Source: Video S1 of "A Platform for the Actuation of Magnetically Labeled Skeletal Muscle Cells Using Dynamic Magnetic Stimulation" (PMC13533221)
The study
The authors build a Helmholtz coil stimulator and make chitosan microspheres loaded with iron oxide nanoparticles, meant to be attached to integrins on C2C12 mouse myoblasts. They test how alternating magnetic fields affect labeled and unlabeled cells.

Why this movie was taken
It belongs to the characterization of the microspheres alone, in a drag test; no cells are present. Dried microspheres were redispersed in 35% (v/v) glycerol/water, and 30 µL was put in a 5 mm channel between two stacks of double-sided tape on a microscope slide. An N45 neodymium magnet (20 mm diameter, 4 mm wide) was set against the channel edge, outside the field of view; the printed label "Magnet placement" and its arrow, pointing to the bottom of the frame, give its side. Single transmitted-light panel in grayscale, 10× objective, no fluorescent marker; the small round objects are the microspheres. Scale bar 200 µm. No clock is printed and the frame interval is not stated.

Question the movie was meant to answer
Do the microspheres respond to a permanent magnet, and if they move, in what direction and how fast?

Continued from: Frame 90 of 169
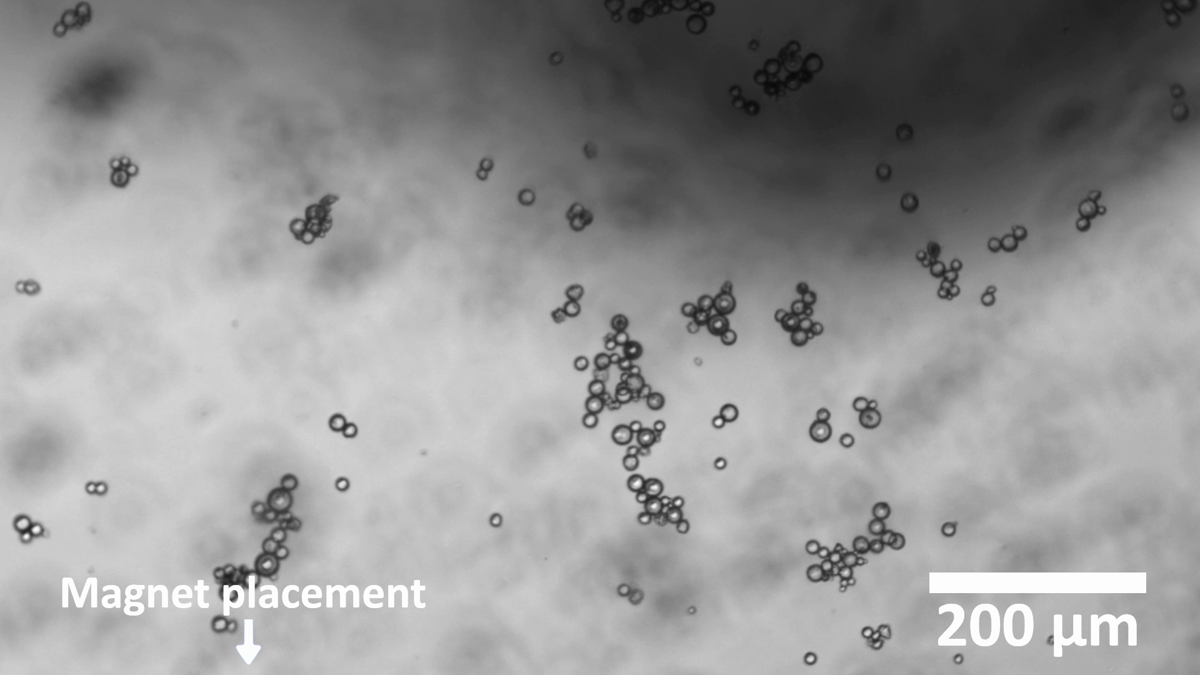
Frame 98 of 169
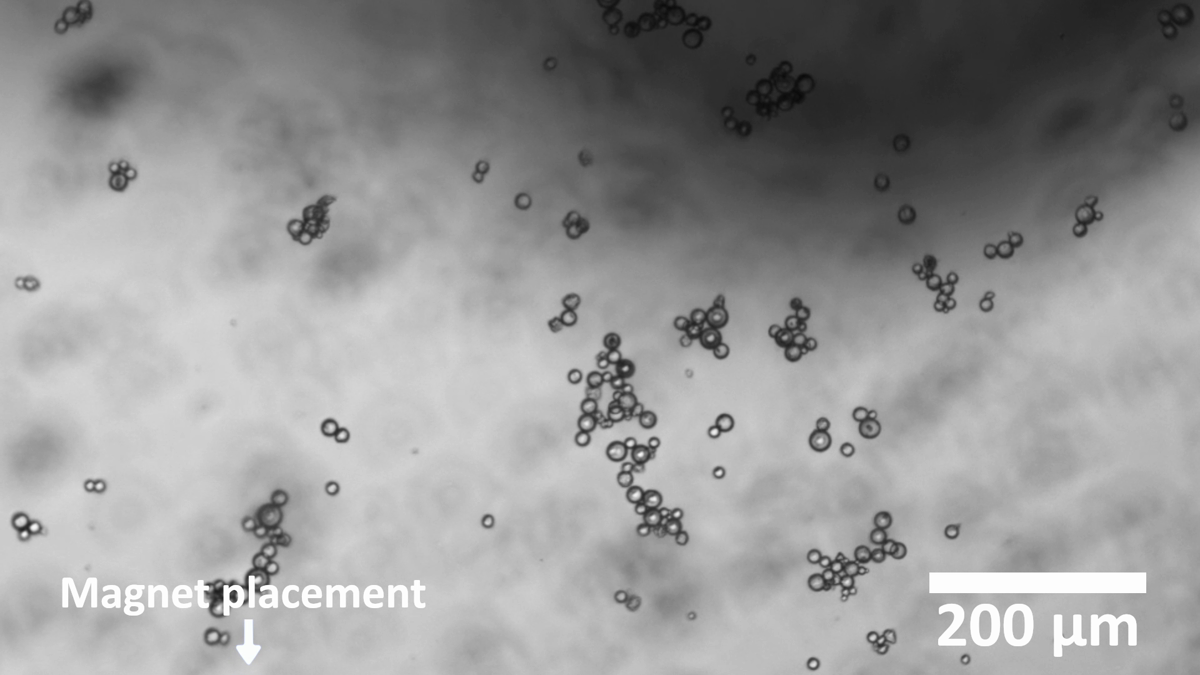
The microspheres keep drifting toward the magnet, and the crowded column is now closing into one train. Over eight frames the big central cluster advances about 17 µm and the small groups ahead of it about 15 µm, but the leading compact clump only about 11 µm. The small group's front sphere now appears almost to meet the back of that clump, though contact at the same depth is not proven and the spacing is still falling. Slow leaders being caught from behind fits drag shielding and shared flow better than magnet distance.

The pull has not strengthened: distances per frame look larger, but many frames repeat, and these eight frames contain as many fresh images as the previous eleven, over which the cluster covered the same distance. The far-left pair retreats about 4 µm, also as before. The small ring-shaped particle right of the column moves about 11 µm magnetward and 9 µm leftward, so it is being drawn in behind the cluster; being possibly a microsphere itself, it does not show how much of the cluster's motion is due to liquid.

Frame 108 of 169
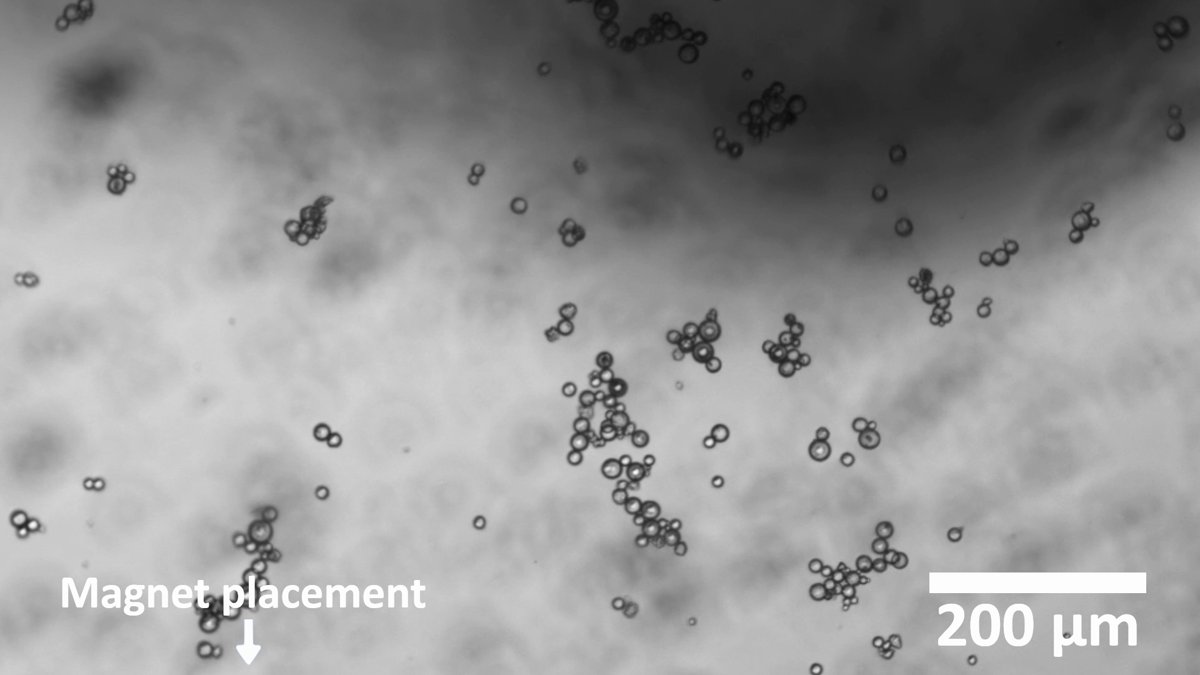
The microspheres are still drifting toward the magnet under the same balance of pull, drag and shared flow, and the central train keeps packing up from behind. The big cluster advances about 17 µm, the row ahead about 16 µm and the small group about 15 µm, but the leading compact clump only about 10 µm. The sphere in front of the group now lies against the clump's rear. The earlier apparent meeting was therefore probably not yet firm contact. The clump has not yet sped up. End-to-end attraction between magnetized spheres could help close such gaps, but drag shielding would also do so.

The fastest body is now the large dense clump far behind, which advances about 19 µm despite being farther from the magnet, so load, size or local flow must outweigh distance here. Around the train, the suspected recirculation persists: a speck left of it slides about 8 µm outward without advancing, and the far-left pair retreats about 4 µm.

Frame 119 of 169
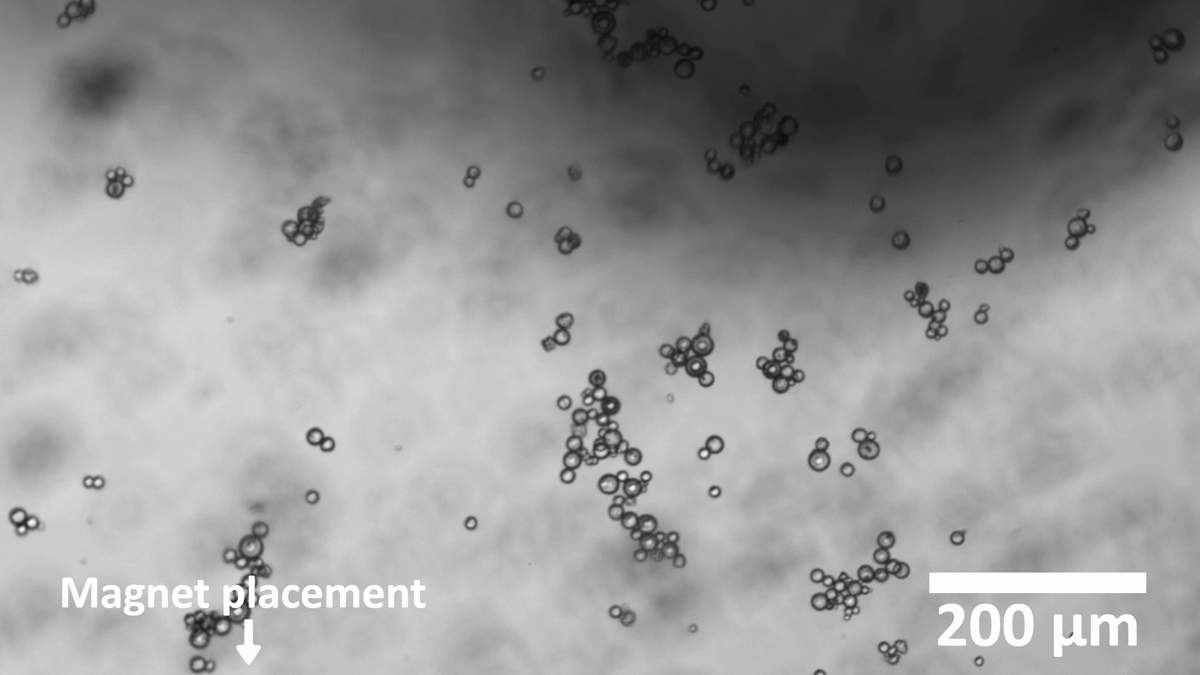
The leading compact clump speeds up now that the small group presses against its rear. It makes about 13 µm over these 11 frames, compared with 10 µm over the previous ten, an interval with the same number of fresh images. The change comes within a few frames of contact, around frame 112: its pace rises by about a quarter while the group behind it slows slightly, to 14 µm. A large sphere to the right of the train gains only about 5%, so the leader's change is mostly local, and the followers are probably pushing it or sharing the drag on it. That exchange also makes real contact at the same depth more likely than a mere overlap in the image. The big cluster still covers about 17 µm and packs up from behind.

The dense clump far behind remains fastest, at about 20 µm. The small ring-shaped particle right of the cluster travels about 12 µm magnetward and 9 µm inward, while a single sphere left of the train slides about 8 µm outward without advancing. The single fits the suspected recirculation; the far-left pair again retreats, by about 3 µm.

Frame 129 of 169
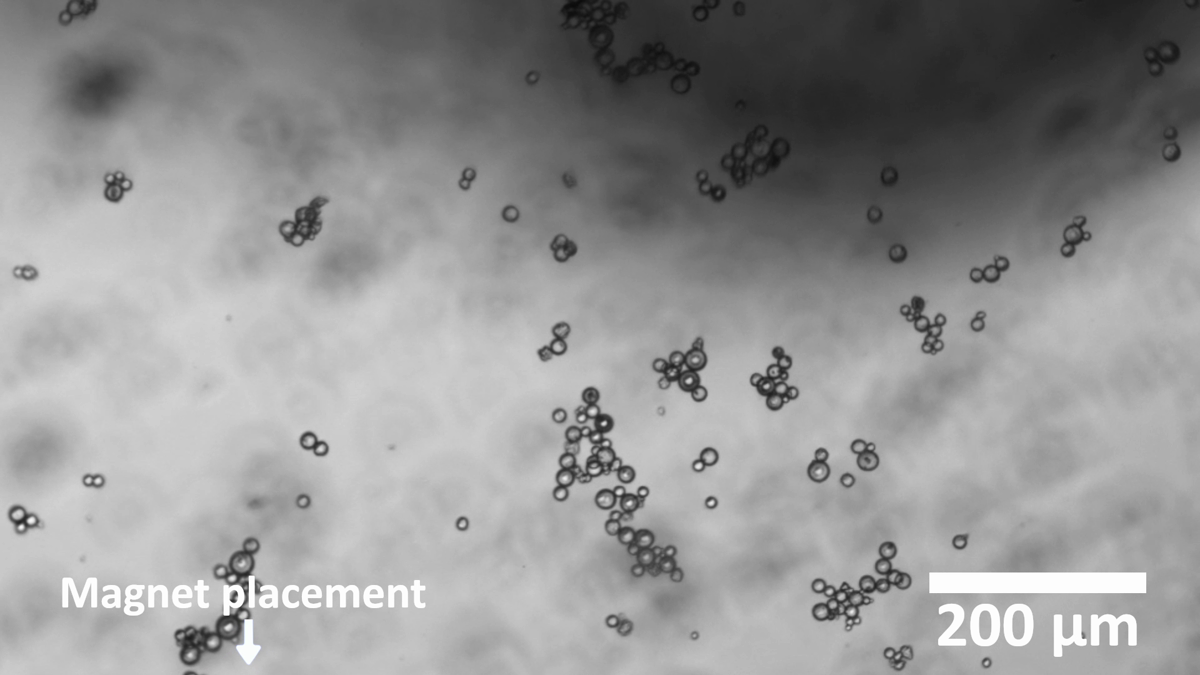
The front of the central train now travels close to a single coupled body: over these ten frames the leading compact clump covers about 13 to 14 µm and the small groups pressed against it about 14 µm. The leader therefore keeps the faster pace it gained on contact, up from about 10 µm in the interval before it was reached. The followers may be pushing it, or lowering its drag by travelling so close. The big cluster still covers about 16 µm, so packing from behind continues, though its lead over the groups is narrowing.

The dense clump far behind remains fastest, at about 20 µm. The elongated clump advances about 13 to 14 µm and slips about 9 µm sideways, its front spheres leaving view. The small ring-shaped particle beside the cluster moves about 12 µm magnetward and 8 µm inward, while the single left of the train slides 8 µm outward, so the suspected recirculation continues.

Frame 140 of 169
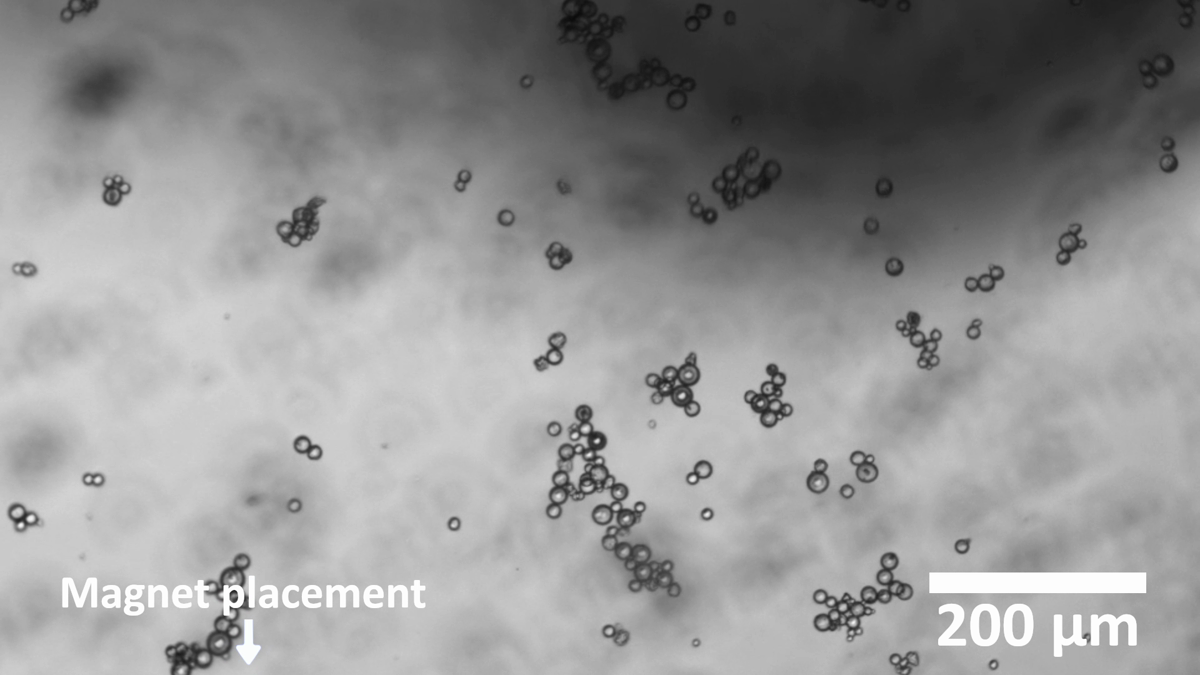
The microspheres keep drifting toward the magnet, and the front of the central train now travels nearly as one body. Its leading clump covers about 14 µm in 11 frames and the groups behind it about 15 µm. Since this interval holds as many fresh images as the last, the leader has kept the speed it gained on contact rather than falling back. The big cluster still gains on them slightly, at about 16 µm.

Local flow probably sets much of the slower motion. On the right of the train, a large sphere and a small single near it both advance about 10 µm, although equal iron loading would predict a faster large one. A small ring-shaped particle ahead of the train, under 10 µm across, moves about 7 µm, perhaps a small microsphere and perhaps carried by liquid the train pushes forward.

The dense trailing clump remains fastest, at about 21 µm, roughly double the singles beside it, so it probably has the strongest pull relative to its drag. The far-left spheres again retreat 1 to 3 µm.

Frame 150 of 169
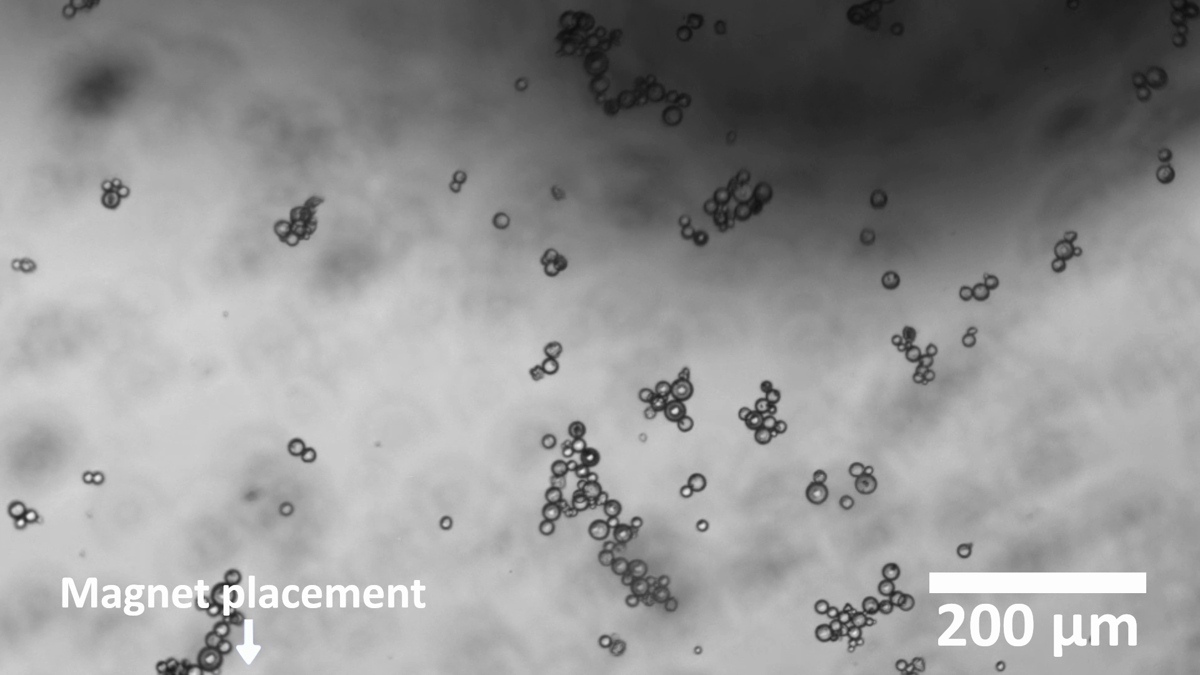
The central train now travels at nearly one speed along its whole length, so packing from behind has almost ceased. Over these ten frames the big cluster advances about 15 µm, the groups ahead 14 µm and the leading clump about 14 µm. The cluster has slowed from about 16 µm in the previous interval as it closed on the row, while separate clumps to its right kept their pace, so crowding probably couples these bodies through contact and the liquid between them.

A small ring-shaped particle just ahead of the loose clump behind the train moves about 12 µm magnetward and 9 µm inward, almost matching that clump's 14 and 6 µm. It resembles a faint small microsphere, so the match need not mean that liquid carries the clump; if it holds little iron, flow would account for most of the motion there, and the clump may itself drive that flow.

The dense trailing clump still outruns its neighbours, at about 21 µm, while the far-left spheres retreat 2 to 4 µm, so pull and recirculation both persist.

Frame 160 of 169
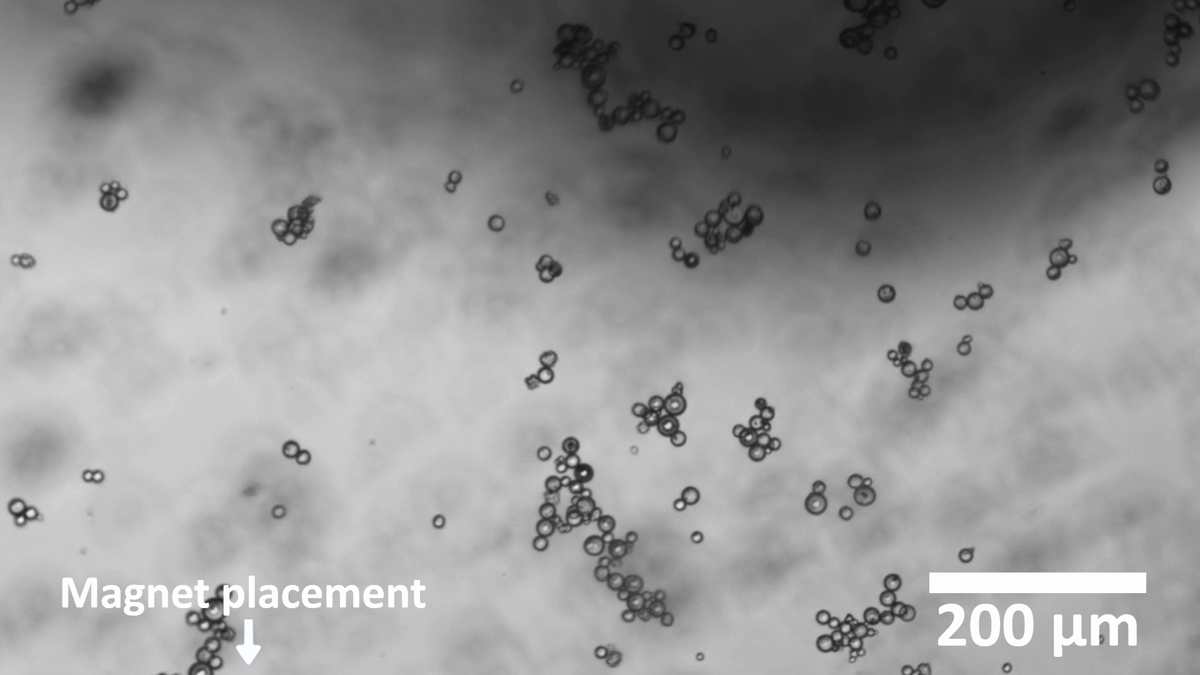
The central train still moves toward the magnet as a coupled body: over these ten frames the big cluster advances about 14 µm and the groups and leading clump about 14 µm, so packing from behind has essentially stopped.

The dense trailing clump remains fastest, at about 21 µm, and the small group beside it keeps up, at 20 to 21 µm. A faint single behind them, about 11 µm across, makes about 14 µm magnetward and 5 µm inward. It is ring-shaped and microsphere-sized, so it probably feels some pull of its own and does not measure the liquid. That a small group matches the dense clump still suggests shared flow as well as strong loading.

Another clump entering opposite the magnet advances about 20 µm. Farther out, the single left of the train slides about 7 µm outward and slips about 1 µm backward, and the far-left spheres retreat 1 to 4 µm. The multi-sphere clump above the elongated one, which had crept magnetward, has stopped and begun to edge back. Recirculation therefore persists alongside the magnetic drift and may be gaining on the left.

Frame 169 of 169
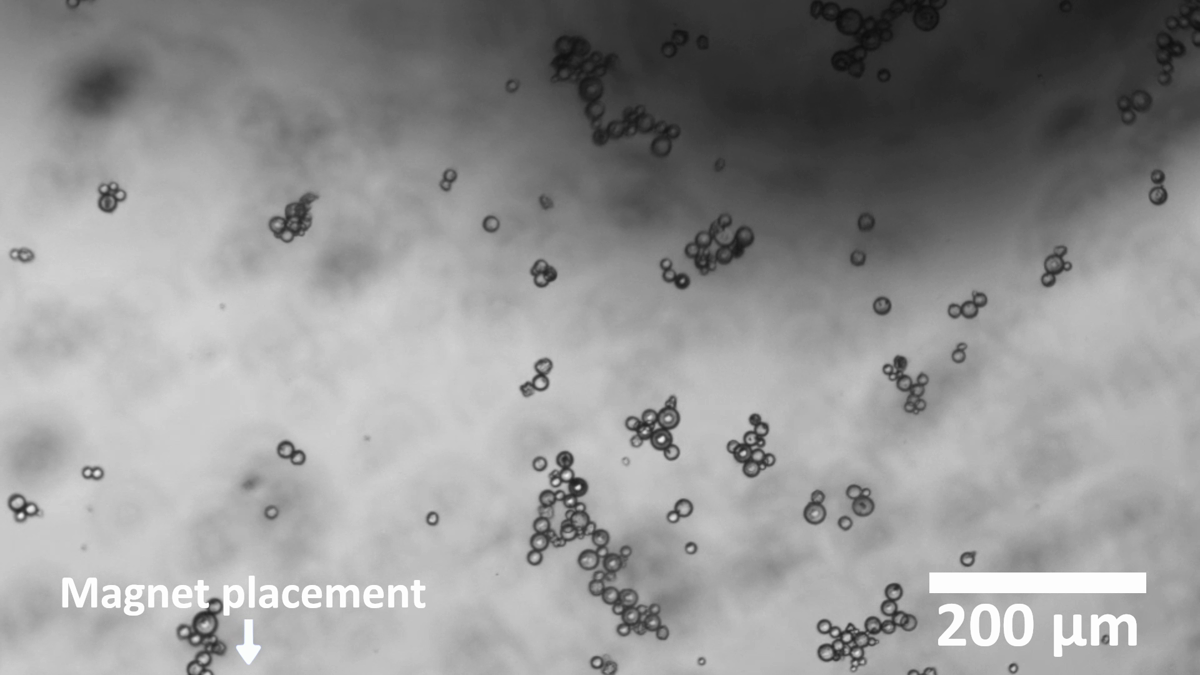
The microspheres end the recording still drifting toward the magnet, but backward motion on the left has strengthened. The far-left pair now retreats about 5 µm, against 4 µm in the previous interval, the multi-sphere clump that once crept magnetward backs up by nearly 3 µm, and the single left of the train slides about 6 µm outward and 3 µm backward. A pair and a single nearer the train, still advancing before, almost halt. Spheres on the right slow much less, so the liquid's flow has probably shifted, while the blurred background stays put; a weaker pull alone would not make spheres retreat faster.

The big cluster, the groups and the leading clump each advance about 13 µm, so the train stays coupled, a little slower than before. The dense trailing clump and the small group beside it cover 19 to 20 µm.

Magnetward motion dominates, at roughly 1 µm per frame for many singles and 2 for the fastest clumps. Without the frame interval or a magnet-free control, true speed and force remain unknown. Most clumps hold together, and such uneven aggregates would probably load integrins unevenly on myoblasts.

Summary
Chitosan microspheres carrying iron oxide should feel a pull up the magnet's field gradient, and in viscous liquid drag balances that pull almost at once, giving steady drift. Most spheres and clumps move toward the magnet by frame 15 and keep going to frame 169. Over the movie the big central cluster advances about 280 µm and the compact clump ahead of it about 190 µm, so the column shortens from behind. Each time a faster body catches a slower one, the slower one speeds up by about a quarter: the small group near frame 85, when the row reaches it, and the leading clump near frame 112, when the group presses on it. The train moves almost as one body from about frame 140. A dense clump that enters later, opposite the magnet, is faster still, at about 2 µm per frame.

The liquid probably moves too. A single sphere left of the train slides about 105 µm sideways with little advance, and the far-left pair retreats about 60 µm. This fits recirculation, perhaps driven by the clumps themselves, although background flow is possible. After about frame 152 the backward motion on the left strengthens, and the multi-sphere clump there reverses. Most clumps stay intact.

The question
The movie answers this partly. Direction is clear: comparing frames 1, 41, 90, 129 and 169, most microspheres move toward the magnet, while blurred background features stay fixed. The far-left spheres, which retreat, are the main exception, joined by a few other left-side bodies at the end. Many bodies advance about 1 µm per frame, the central cluster averages 1.7 and the fastest reach about 2. About half the frames repeat the one before, so speeds over a few frames are unreliable, and speed in µm per second cannot be given because the frame interval is unknown. A magnetic response is likely but not isolated, because there is no magnet-free control and the liquid seems to move as well, so raw speeds may overstate magnetic drift in the centre and understate it where flow opposes it.

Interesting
First, liquid may carry part of the motion. Retreating and sideways-sliding bodies are the best evidence, since a pull toward the magnet would not produce them. How much flow helps the central clumps is unknown: the small particles travelling beside them are ring-shaped and about 9 to 11 µm across, so they may be microspheres rather than tracers. In modelling of bead magnetophoresis, moving beads can change the flow pattern (PMC6514169). Confidence in flow is moderate; iron-free tracer beads, dilute spheres and magnet removal would test it.

Second, size poorly predicts speed: a large sphere and a small neighbour on the right each advance about 150 µm. Unequal iron loading, wall drag or shared flow could explain this, so cells might receive unequal forces. The match is clear, its cause uncertain; single-sphere iron measurements with depth-resolved tracking would help.

Third, most clumps survive transport, and touching bodies seem to pass force along the train, since leaders speed up when reached. Clumps on myoblasts could likewise concentrate force on a few integrin sites or bridge cells. The cohesion and the speed changes are clear; pushing, as against shared drag, is probable, and the cellular effect is a guess. Comparing dispersed and clumped spheres on C2C12 cells, with focal-adhesion staining and calcium imaging under the field, would test it.

